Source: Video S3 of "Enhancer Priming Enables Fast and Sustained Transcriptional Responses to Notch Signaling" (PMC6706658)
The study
The authors film transcription live in Drosophila embryos to ask how enhancers read Notch activity. An MS2 reporter driven by a Notch-responsive enhancer makes RNA loops that bind MCP-GFP, so nascent transcription appears as a bright nuclear spot whose brightness reflects the number of transcripts being made.

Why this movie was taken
Besides normal Notch signalling in the mesectoderm, the embryo carries eve2-NICD, designed to supply the active Notch fragment (NICD) in a stripe orthogonal to the mesectoderm. The reporter is probably m5/m8-peve; file order suggests this, but the similar sim-peve movie (Video S4) cannot be excluded. Left: MCP-GFP, gray. Right: MCP-GFP, green, with nuclei (His2Av-RFP), blue. Each is a maximum projection of 29 planes 1 µm apart; the narrow strip on top is not explained. Anterior left, imaged from the ventral side; 0.36 µm per original pixel (400 x 400), stated 15 s per frame. The clock runs from -10 min (nc13) to 70 min (nc14); zero is the start of nc14.

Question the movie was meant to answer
Where and when do transcription spots appear in an embryo given extra NICD, and how do they change over time?

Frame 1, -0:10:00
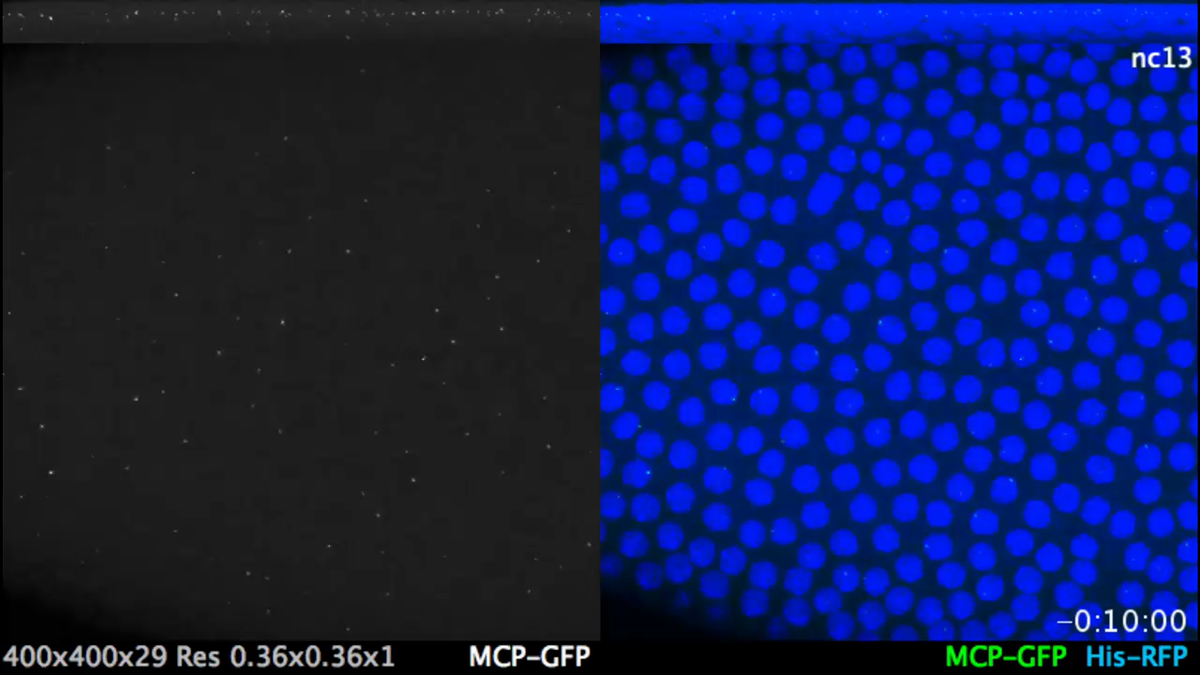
This is a *Drosophila* embryo in nc13, a syncytial blastoderm whose nuclei share one cytoplasm beneath the plasma membrane. The next division leads into nc14, when membranes grow down between the nuclei to form cells. From other work, Delta from the mesoderm then activates Notch in the mesectoderm, a single row of cells along each mesoderm border. Cleaved NICD enters their nuclei and joins Su(H) and Mastermind on enhancers that Dorsal and Twist also bind, while Snail represses some targets in the mesoderm. The eve2-driven NICD should bypass the need for Delta in a stripe crossing these rows, testing whether NICD is sufficient or whether the enhancer also needs positional factors.

The reporter is already firing, but without a Notch pattern. About 60 of some 270 interphase nuclei carry a clear MCP-GFP spot, across the whole field, with neither a mesectodermal line nor a transverse stripe. Almost every active nucleus has just one, and about 90% of the spots lie on nuclei, which cover less than half the area, so most are probably nascent transcripts and not MCP-GFP aggregates. A companion m5/m8-peve embryo without eve2-NICD fires similarly before nc14, whereas sim-peve embryos hardly do, so this activity is probably Notch-independent and marks the reporter as m5/m8. An elongated nuclear mass beside smaller nuclei and an open gap probably reflects a local defect from an earlier division, though overlap in the projection could also produce it.

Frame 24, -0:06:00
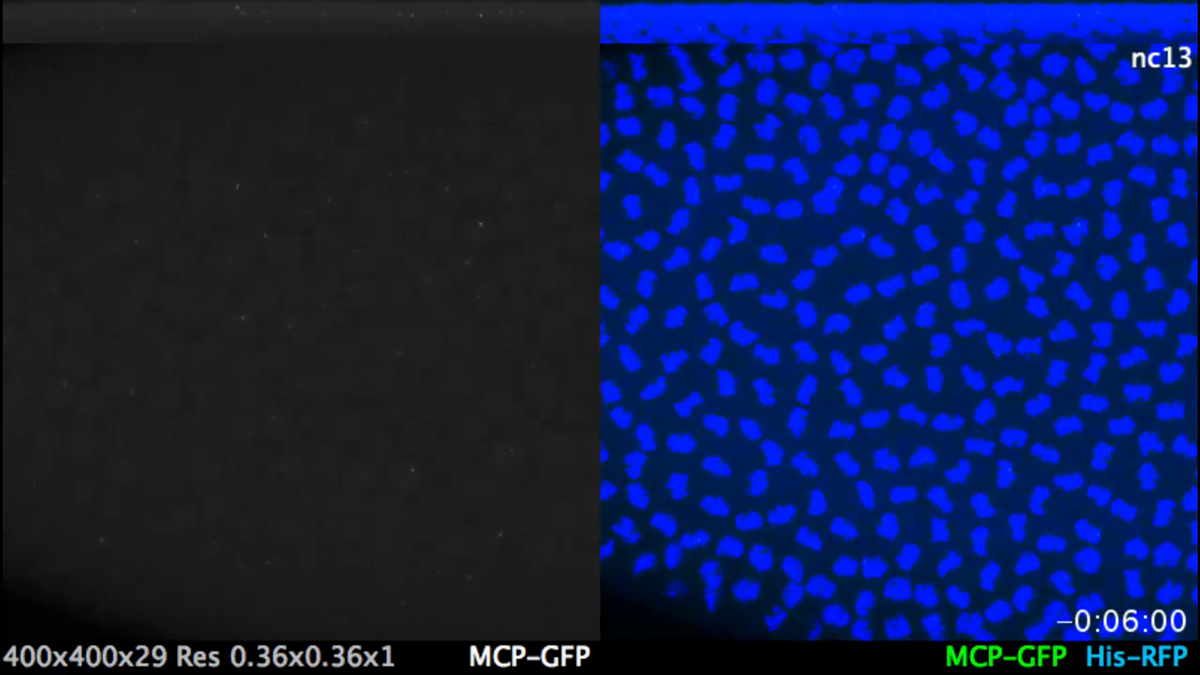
The nuclei have left interphase and entered the mitosis that ends nc13. Their His2Av-RFP outlines stayed round at first, became lumpy as chromosomes condensed over roughly a minute, then collapsed quickly into the compact, often bar-like or notched chromatin masses of prometaphase or metaphase. Nearly all nuclei did this together, as expected when Cdk1 activity spreads through a shared cytoplasm. The bars point in many directions, so the spindles probably do too, and sister chromatids are not yet clearly separated.

Most MCP-GFP puncta persisted into early condensation but are gone now, leaving a few faint ones. This strengthens the idea that some marked nascent RNA, because mitotic condensation is known to stop transcription and release unfinished transcripts. It is not proof: nuclear envelope breakdown could also disperse MCP-GFP clusters. No mesectodermal line or transverse stripe appeared before this shutdown, so the embryo has not yet shown a patterned response to NICD.

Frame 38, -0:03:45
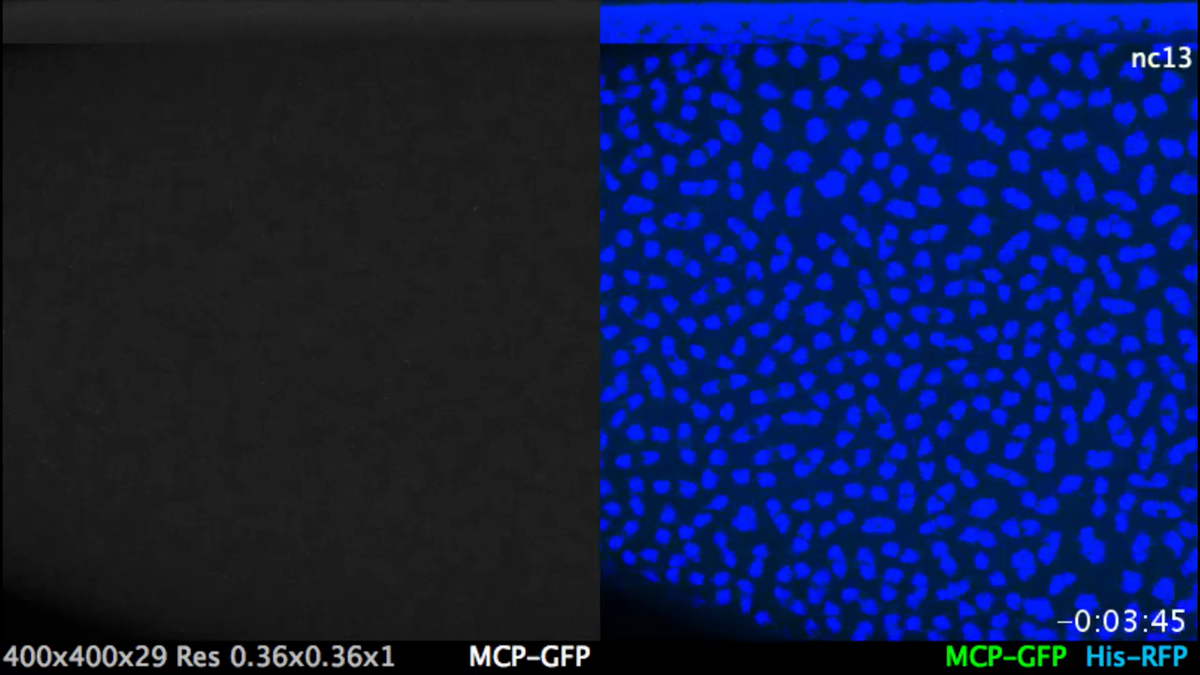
The nuclei have passed from metaphase into anaphase, doubling the chromatin masses across much of the field. The chromosomes stayed in compact plates for about a minute and a half, then those plates thickened into rounder blocks, probably as sister chromatids began to part. Within the next 15 seconds many resolved into smaller, closely spaced daughter sets. This long hold and abrupt release fits the known switch in which the APC/C destroys securin and cyclin B, freeing separase to cut cohesin.

Exit from metaphase is less uniform than entry looked: the centre and much of the anterior have separated, while many nuclei toward the posterior and one lateral side remain single or elongated. This probably reflects a mitotic wave spreading through the shared cytoplasm.

The last MCP-GFP puncta have almost vanished, consistent with the continuing mitotic block to transcription. Any NICD already present therefore cannot yet be judged by this reporter; the informative test comes when daughter nuclei re-form and decondense.

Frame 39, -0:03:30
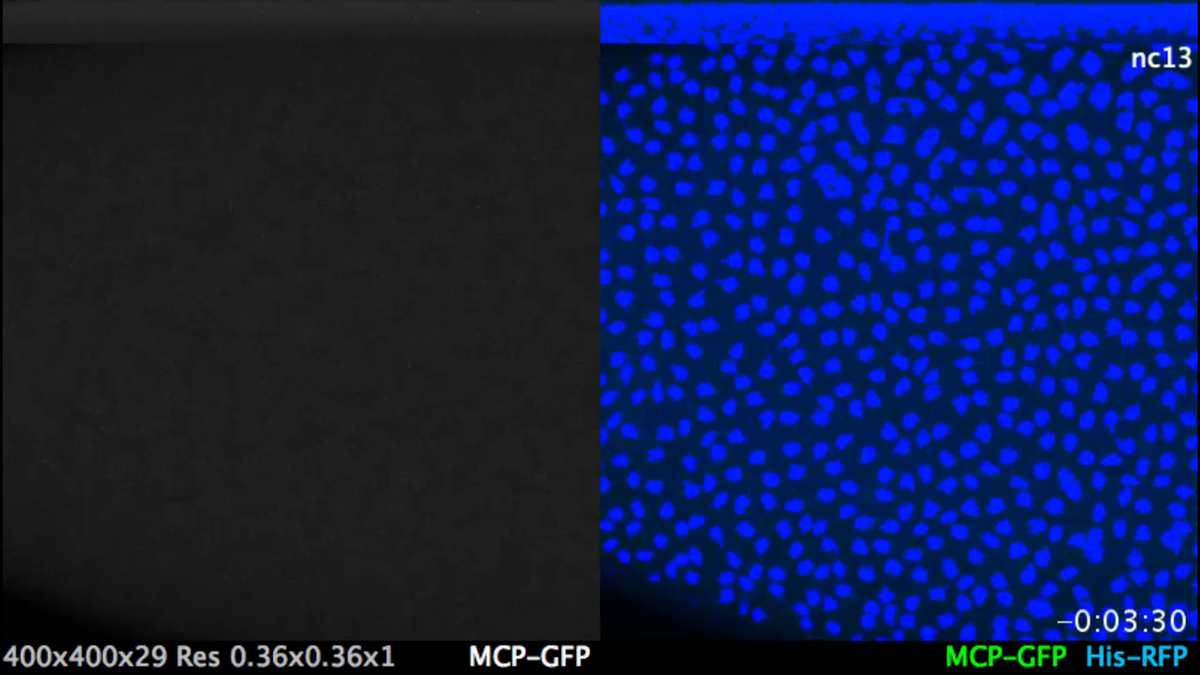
The nuclei toward the posterior have now caught up and completed the main separation of their sister chromatids, so most of the field holds compact daughter chromatin sets. The single or joined masses that lagged there have split within 15 seconds, and sisters already sit several micrometres apart. That speed fits anaphase spindles pulling chromosomes poleward and then elongating. The short lag supports a mitotic wave through the shared cytoplasm, though two frames cannot establish its path.

A few pairs still trail thin His2Av-RFP threads or form a dumbbell, mainly toward one lateral side. These may be late-separating chromosome arms, common just before anaphase ends, or true bridges; if they persist, incomplete segregation becomes more likely. One large irregular clump has not resolved into two clean sets, and could be a faulty division or overlapping nuclei.

MCP-GFP still shows no clear transcription spots, as expected while the chromatin remains condensed.

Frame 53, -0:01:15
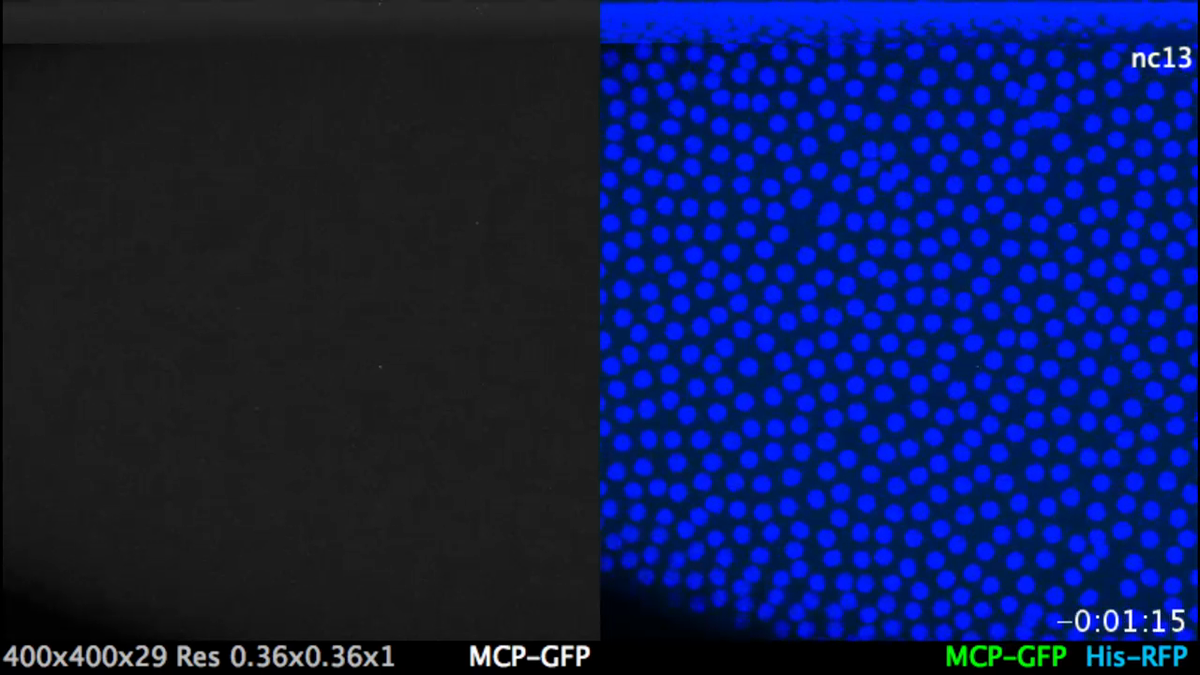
The daughter chromosome sets have finished separating and re-formed interphase-like nuclei, completing the nuclear side of the last syncytial division. The late-separating masses toward one lateral side split first and the His2Av-RFP threads disappeared, so most were probably trailing arms rather than lasting bridges. Daughter sets stayed small and irregular until about -2:30, then rounded and swelled quickly over the next minute. Falling Cdk1 activity probably lets envelopes re-form, nuclear import resume and chromatin decondense.

The nuclei also moved from uneven groupings into a nearly regular array, probably because microtubule asters and cortical actin push neighbours apart. That order sets up one nucleus per future cell. The irregular clump, which came from the elongated nc13 nucleus, pulled apart into two oversized nuclei, one still elongated, as expected if the parent carried extra chromosomes. Its smaller neighbours produced a separate crowded patch of small, touching nuclei, probably a local division or spacing fault.

MCP-GFP shows only a few isolated faint points, one of them lying between nuclei, so there is no convincing restart of transcription and no stripe. Nuclear re-formation precedes detectable reporter output.

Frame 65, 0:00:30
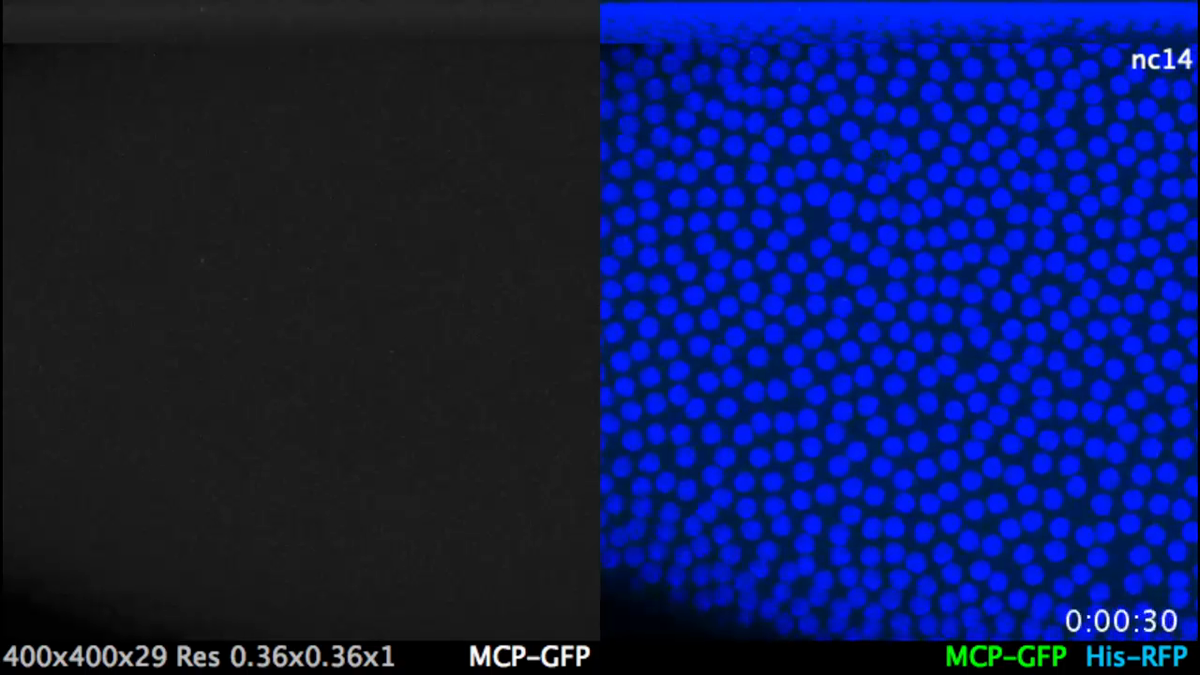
The embryo has just entered nc14, and its nuclei are rebuilding for a long interphase. Nearly all have swollen a little more and stayed round and evenly filled with His2Av-RFP, probably because nuclear import and chromatin decondensation continue. The fast swelling is over, and the array has kept its order with only a slight collective shift.

The crowded patch toward one lateral side is the exception. Two unusually large nuclei have come close together, while several small, irregular neighbours have dimmed and lost clear edges. In other embryos, nuclei that divide badly drop from the cortex into the yolk, so these may be starting to sink, though overlap could also blur them.

MCP-GFP still shows only a few faint, isolated points and no stripe or line. Round, re-formed nuclei are therefore not enough for detectable reporter output. Polymerases may not yet have reloaded, and eve2-driven NICD may still be too scarce, since it must itself be transcribed and translated.

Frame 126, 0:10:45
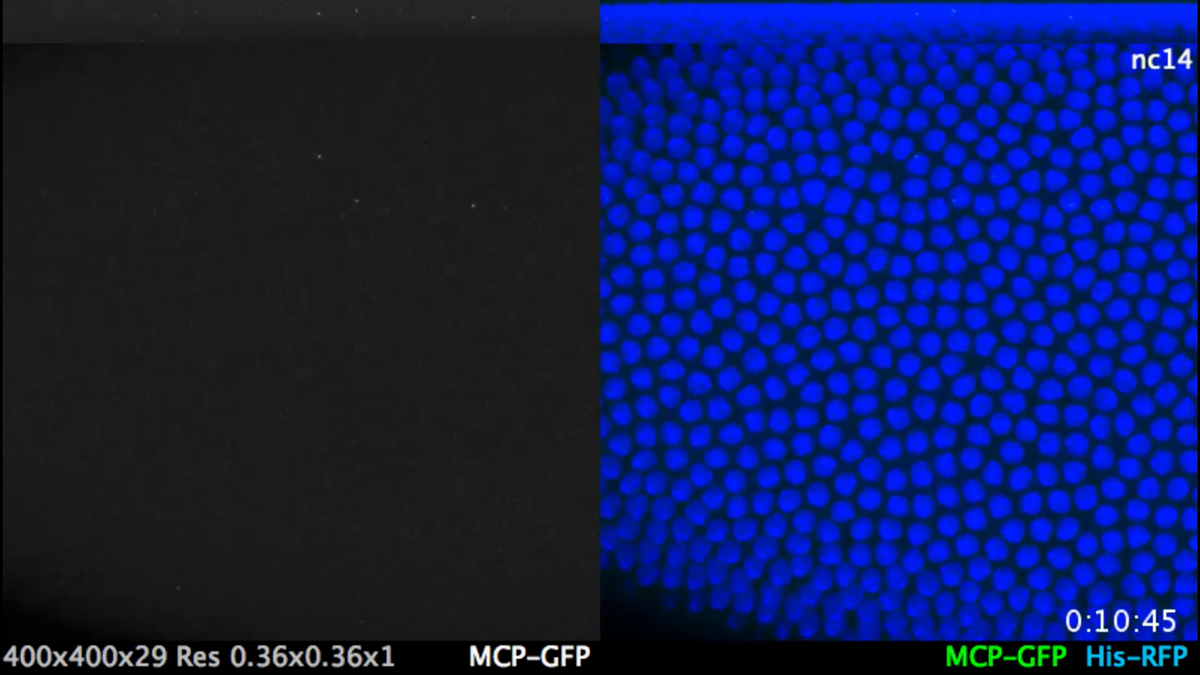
The embryo is settling into the long nc14 interphase after a weak, brief bout of reporter firing. MCP-GFP spots returned from about 1:30, and about 15 nuclei fired between 3 and 9 min before output fell to three or four spots at 10:45. The first spots lay in ventral and lateral nuclei alike; a companion m5/m8-peve embryo without eve2-NICD does the same until about 4 min, so they are probably leftover early, Notch-independent activity. From about 5 min the ventral nuclei fell silent, while both flanks kept firing for another four to five minutes. Repression beginning in the prospective mesoderm, probably by Snail, would explain that, with Dorsal, Twist or the first NICD sustaining the flanks. The spots typically last one to two minutes on a nucleus, more like transcription bursts than aggregates. With no continuous mesectodermal row or transverse stripe, there is no patterned Notch response yet.

The nuclei have enlarged slightly and pack more evenly. In the crowded patch, the small, irregular nuclei faded away over the first several minutes, leaving a gap, while the two unusually large nuclei stayed side by side at the surface. This strengthens the idea that faulty nuclei sank into the yolk, which would keep them out of the future epithelium.

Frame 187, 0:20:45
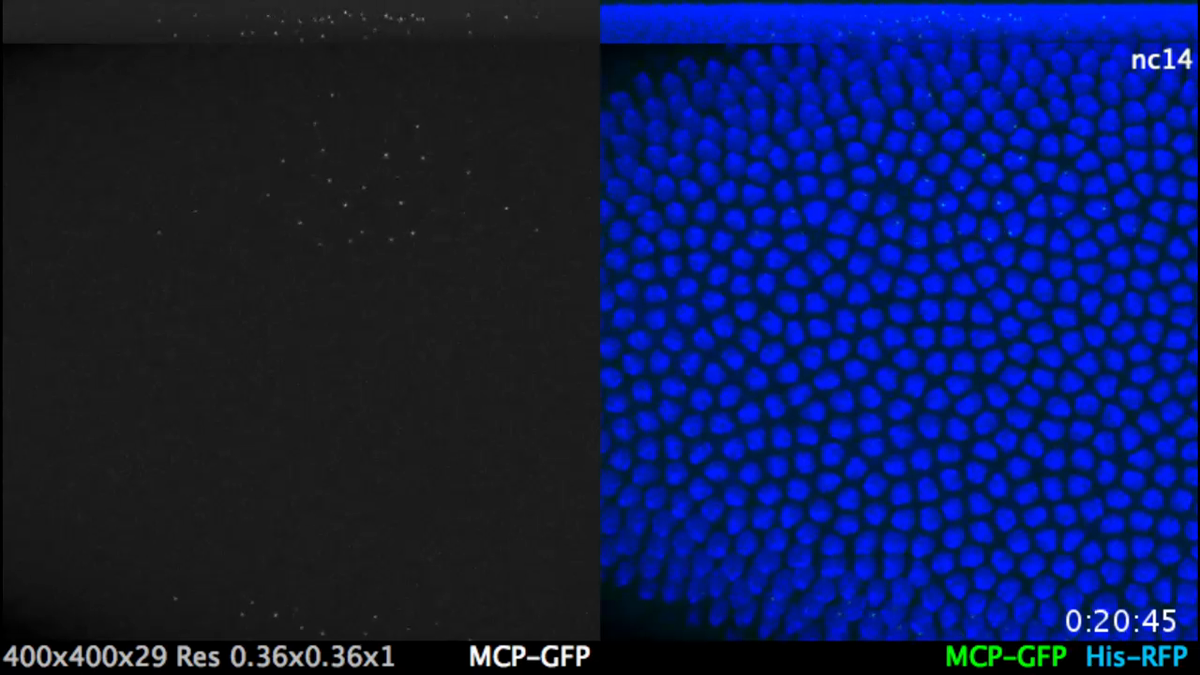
The embryo now shows its first patterned reporter response. The early points had almost gone by 14:00, so they were a brief phase of their own. From about 15:45 faint spots reappeared, and from 17:30 to 20:45 they brightened and multiplied to about 25 on one lateral side, mostly on nuclei. Most form a cluster roughly 45 µm wide along the anterior-posterior axis, probably where eve2-driven NICD has accumulated enough to act with Su(H). A few lie farther along the cluster's ventral edge, perhaps the beginning of the mesectodermal row.

The cluster stops sharply at that edge, and a smaller group appears at the opposite lateral margin at a similar axial level. Nuclei between them stay silent across roughly 85 µm, about the expected mesoderm width. Because eve2 should supply NICD there too, Snail probably represses the enhancer, though neither protein is visible. NICD alone therefore seems insufficient for this enhancer.

The nuclei have become more angular, probably from tighter packing as cellularization proceeds.

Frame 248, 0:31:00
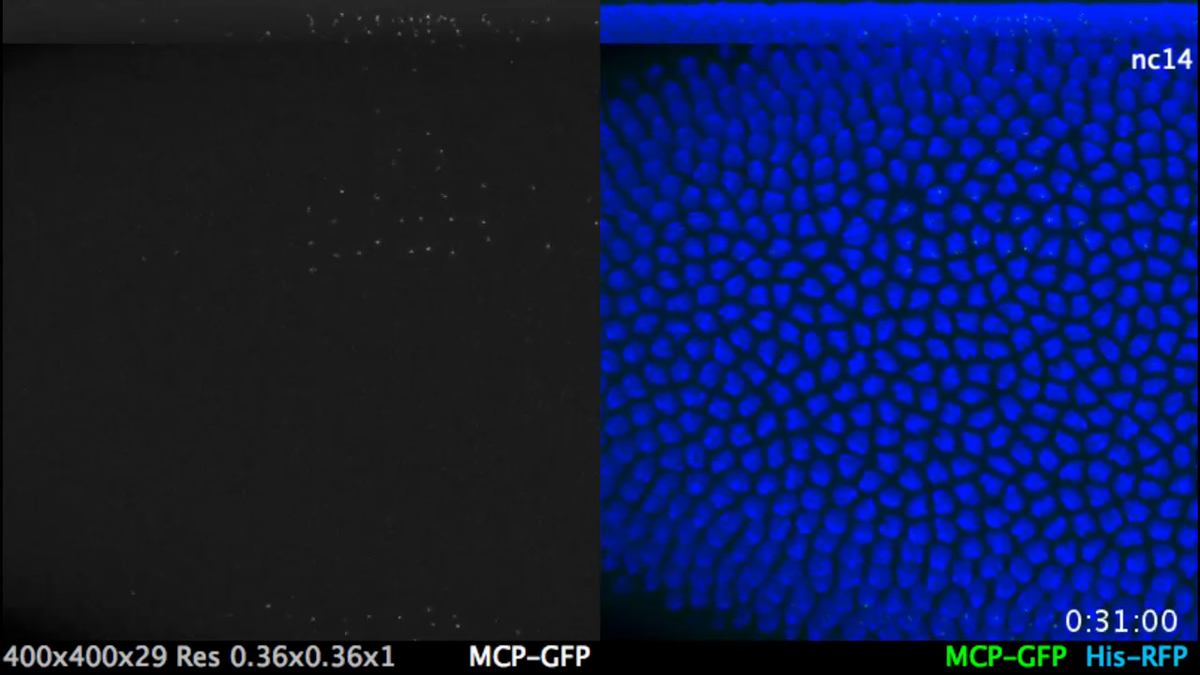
The embryo has brought its patterned reporter response to a plateau and is holding it in the same kind of domain. Active nuclei rose from about 30 at 20:45 to about 50 by 25 min across both flanks, then eased to just over 40 at 31:00, some 30 of them on the better-viewed flank. Individual spots vary, but such persistence argues for continued reinitiation, probably because eve2 keeps supplying NICD.

The ventral edge of the cluster has become a clearer row about one nucleus wide, consistent with the mesectodermal border. Only a few spots extend this row anteriorly and posteriorly, so Delta-driven Notch output is still weak or patchy outside the presumed NICD stripe. The broad ventral region remains silent, supporting repression by Snail there; spots dorsal to the row suggest that extra NICD can activate the enhancer outside the mesectoderm.

Nuclei on both flanks moved about 4 µm posteriorly and 2 µm ventrally, carrying the cluster with them. The cluster's anterior edge shifted farther, about 10 µm, so one row or so of anterior nuclei probably also stopped firing. The nuclei look more angular and irregular, probably as cellularization packs and elongates them, with no furrow yet.

